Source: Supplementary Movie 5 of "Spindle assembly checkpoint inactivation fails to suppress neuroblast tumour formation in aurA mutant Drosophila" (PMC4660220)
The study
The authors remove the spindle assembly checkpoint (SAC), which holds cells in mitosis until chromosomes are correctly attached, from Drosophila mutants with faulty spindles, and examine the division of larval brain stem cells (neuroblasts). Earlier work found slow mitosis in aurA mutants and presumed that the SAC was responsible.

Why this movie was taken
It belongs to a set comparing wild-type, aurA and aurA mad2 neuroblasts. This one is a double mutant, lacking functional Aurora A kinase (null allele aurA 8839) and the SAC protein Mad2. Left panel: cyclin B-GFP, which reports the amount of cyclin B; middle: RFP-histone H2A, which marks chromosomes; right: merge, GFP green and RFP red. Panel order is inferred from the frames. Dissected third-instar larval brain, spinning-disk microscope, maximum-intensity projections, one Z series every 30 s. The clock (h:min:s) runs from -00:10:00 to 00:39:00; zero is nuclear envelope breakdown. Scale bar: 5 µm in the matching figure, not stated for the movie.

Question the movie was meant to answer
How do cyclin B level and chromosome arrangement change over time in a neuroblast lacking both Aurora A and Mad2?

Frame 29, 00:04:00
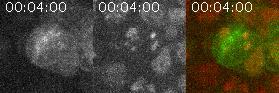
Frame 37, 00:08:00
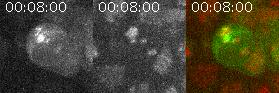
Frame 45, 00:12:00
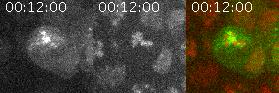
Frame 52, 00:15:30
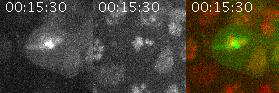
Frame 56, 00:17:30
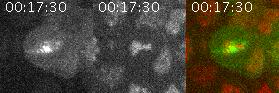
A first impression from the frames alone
Cyclin B holds for about 25 min after envelope breakdown and anaphase waits to about 31-32 min, although Mad2 is absent. Seen: total cyclin B shows no sustained fall until about +25:00, and the chromosomes part at about +31:00 to +32:00. A wild-type neuroblast of the same set had separated its chromosomes by +11:00. Known: without Mad2 the canonical checkpoint cannot hold APC/C-Cdc20, so a SAC-dependent delay should disappear. Inference: losing Aurora A slows cyclin B destruction by another route, such as late APC/C activation, weak Polo or Cdk1 regulation, or poor delivery of cyclin B to the spindle. This runs against the earlier presumption that the SAC causes slow mitosis in aurA mutants.

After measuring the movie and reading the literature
Late cyclin B loss without the mitotic checkpoint
One fly brain stem cell lacking both Aurora A and the checkpoint protein Mad2 keeps its cyclin B for about 25 minutes and separates its chromosomes about 32 minutes after its nuclear envelope breaks down, which is the central result of the source paper, plotted there for 17 such cells.

The spindle assembly checkpoint delays anaphase by using Mad2 to restrain the APC/C, the enzyme that marks cyclin B for destruction. A cell without Mad2 should not wait on that account. The first reader noticed that this aurA mad2 neuroblast waits all the same.

First, what the movie cannot show. It is one cell. It has no mad2-only control, no rescue and no drug test of the checkpoint, so cause and mechanism rest on papers.

The timing holds. Whole-cell cyclin B-GFP stays near its early level to about +23 min, starts down between +24 and +29 depending on the region measured, is halfway at about +31 and nearly gone by +36. The cell median does slip by 10-17% earlier, as cyclin B gathers on the spindle, so slight early loss is possible. Chromosomes begin to part at +32 and form two masses by +33. A neighbouring region is steady, so bleaching is not the cause. The same measure finds the wild-type fall at +8, with separation at +10:30 to +11. Of the other movies, 3 of 3 aurA cells with Mad2 are slow and 0 of 2 wild-type cells are.

The interpretation is supported, but it is the paper's own. The Results cite this movie; Fig. 4c shows this very cell with curves for 17. From plate formation, half the cyclin B takes 4.75 min to go in wild type, 23.2 min in aurA mad2 and 46.2 min in aurA null. The checkpoint is thus not the sole cause, yet removing it halves the null time; the authors say there are two components.

Among suggested routes, general APC/C failure is unlikely because cyclin A disappears on time. Poor spindle delivery is weakened: the spindle-to-cell ratio reaches 3.3 by +6 min, against 3.5 in the wild-type cell, and holds until +28, though in one cell each and with clipping. Weak Polo has since been tested in this tissue: active Polo-T182D shortens mitosis in aurA and aurA mad2, but incompletely, and not in aurA ial.

Open points are modest. Fig. 4e's legend names mad2 but shows no bar. Faint material remains in the mad2 lanes of the blot, and I found no colchicine test of the double mutant. A second checkpoint lesion, bubR1-KEN, leaves the mitotic index high though significantly lower, which makes residual Mad2 an improbable full explanation.

The finding is real, correctly read, and already published as the paper's central result.

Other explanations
1. Residual checkpoint activity: about 4%. For: faint material in both mad2 lanes of the Mad2 blot, also on the uncropped blot (by eye, may be background); no colchicine test of aurA mad2 found by keyword. Against: mad2P is a reported null and abolishes the colchicine response in cenp-meta mad2; bubR1-KEN gives a similar high index.
2. Global APC/C failure: about 3%. Against: cyclin A is lost in prometaphase on schedule in fixed cells.
3. Poor delivery of cyclin B to the spindle as main cause: about 7%. Tested: brightest-20-pixel to cell-median ratio rises from 1.56 before NEBD to 3.3 at +6 and stays 3.5-4.0 until +28; the WT cell reaches 3.5 at +6. Limits: one cell each, different regions, clipping makes the mutant ratio a lower bound. Centrosomal delivery was not measured.
4. Imaging artefact or light-induced slowing: about 2%. Against: steady neighbour, fast WT movies. For: focus jump, clipping; light-induced slowing was not tested.
5. Unusual single cell: about 1%. Fig. 4c shows 17 of 17 plotted cells slower than the WT set; this one (about 32 min) is by eye among the faster.

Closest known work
PMC4660220 (opened, source) is nearest: same cell, same claim, same explanation, n=17. Nothing is left as new.
PMC9009772 (opened): same tissue; polo mad2 also shows SAC-independent late cyclin B loss, and Polo-T182D shortens mitosis in aurA and aurA mad2. Supplies the "weak Polo" mechanism; differs in following tubulin rather than cyclin B for those rescues.
PMC4058087 (opened by keyword): cenp-meta neuroblasts are delayed with slow cyclin B loss while Mad2 and BubR1 persist; differs because the SAC is present.
PMC5316559 (abstract only): Mad2-independent APC/C delay through Sgo2 in fission yeast.
PMC13042919 (abstract only): human AURKA inactivation causes early exit from an unsatisfied SAC, the opposite direction.

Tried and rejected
Bleaching, focus drift, repeated frames, clipping and region choice as causes of the plateau. Peak intensity as an amount: rejected, it clips and follows localisation. The spindle/cell ratio after about +32 is meaningless because the denominator nears zero. Movies 4 and 6 do not show a clean plateau: Movie 4 declines from about +14, Movie 6 from about +38 with a neighbour that also fades (0.8 to 0.55), so only their late steep fall and chromosome timing are used. Automatic blob splitting works only after excluding the neighbouring nucleus. Searches found no earlier independent report of this double mutant.

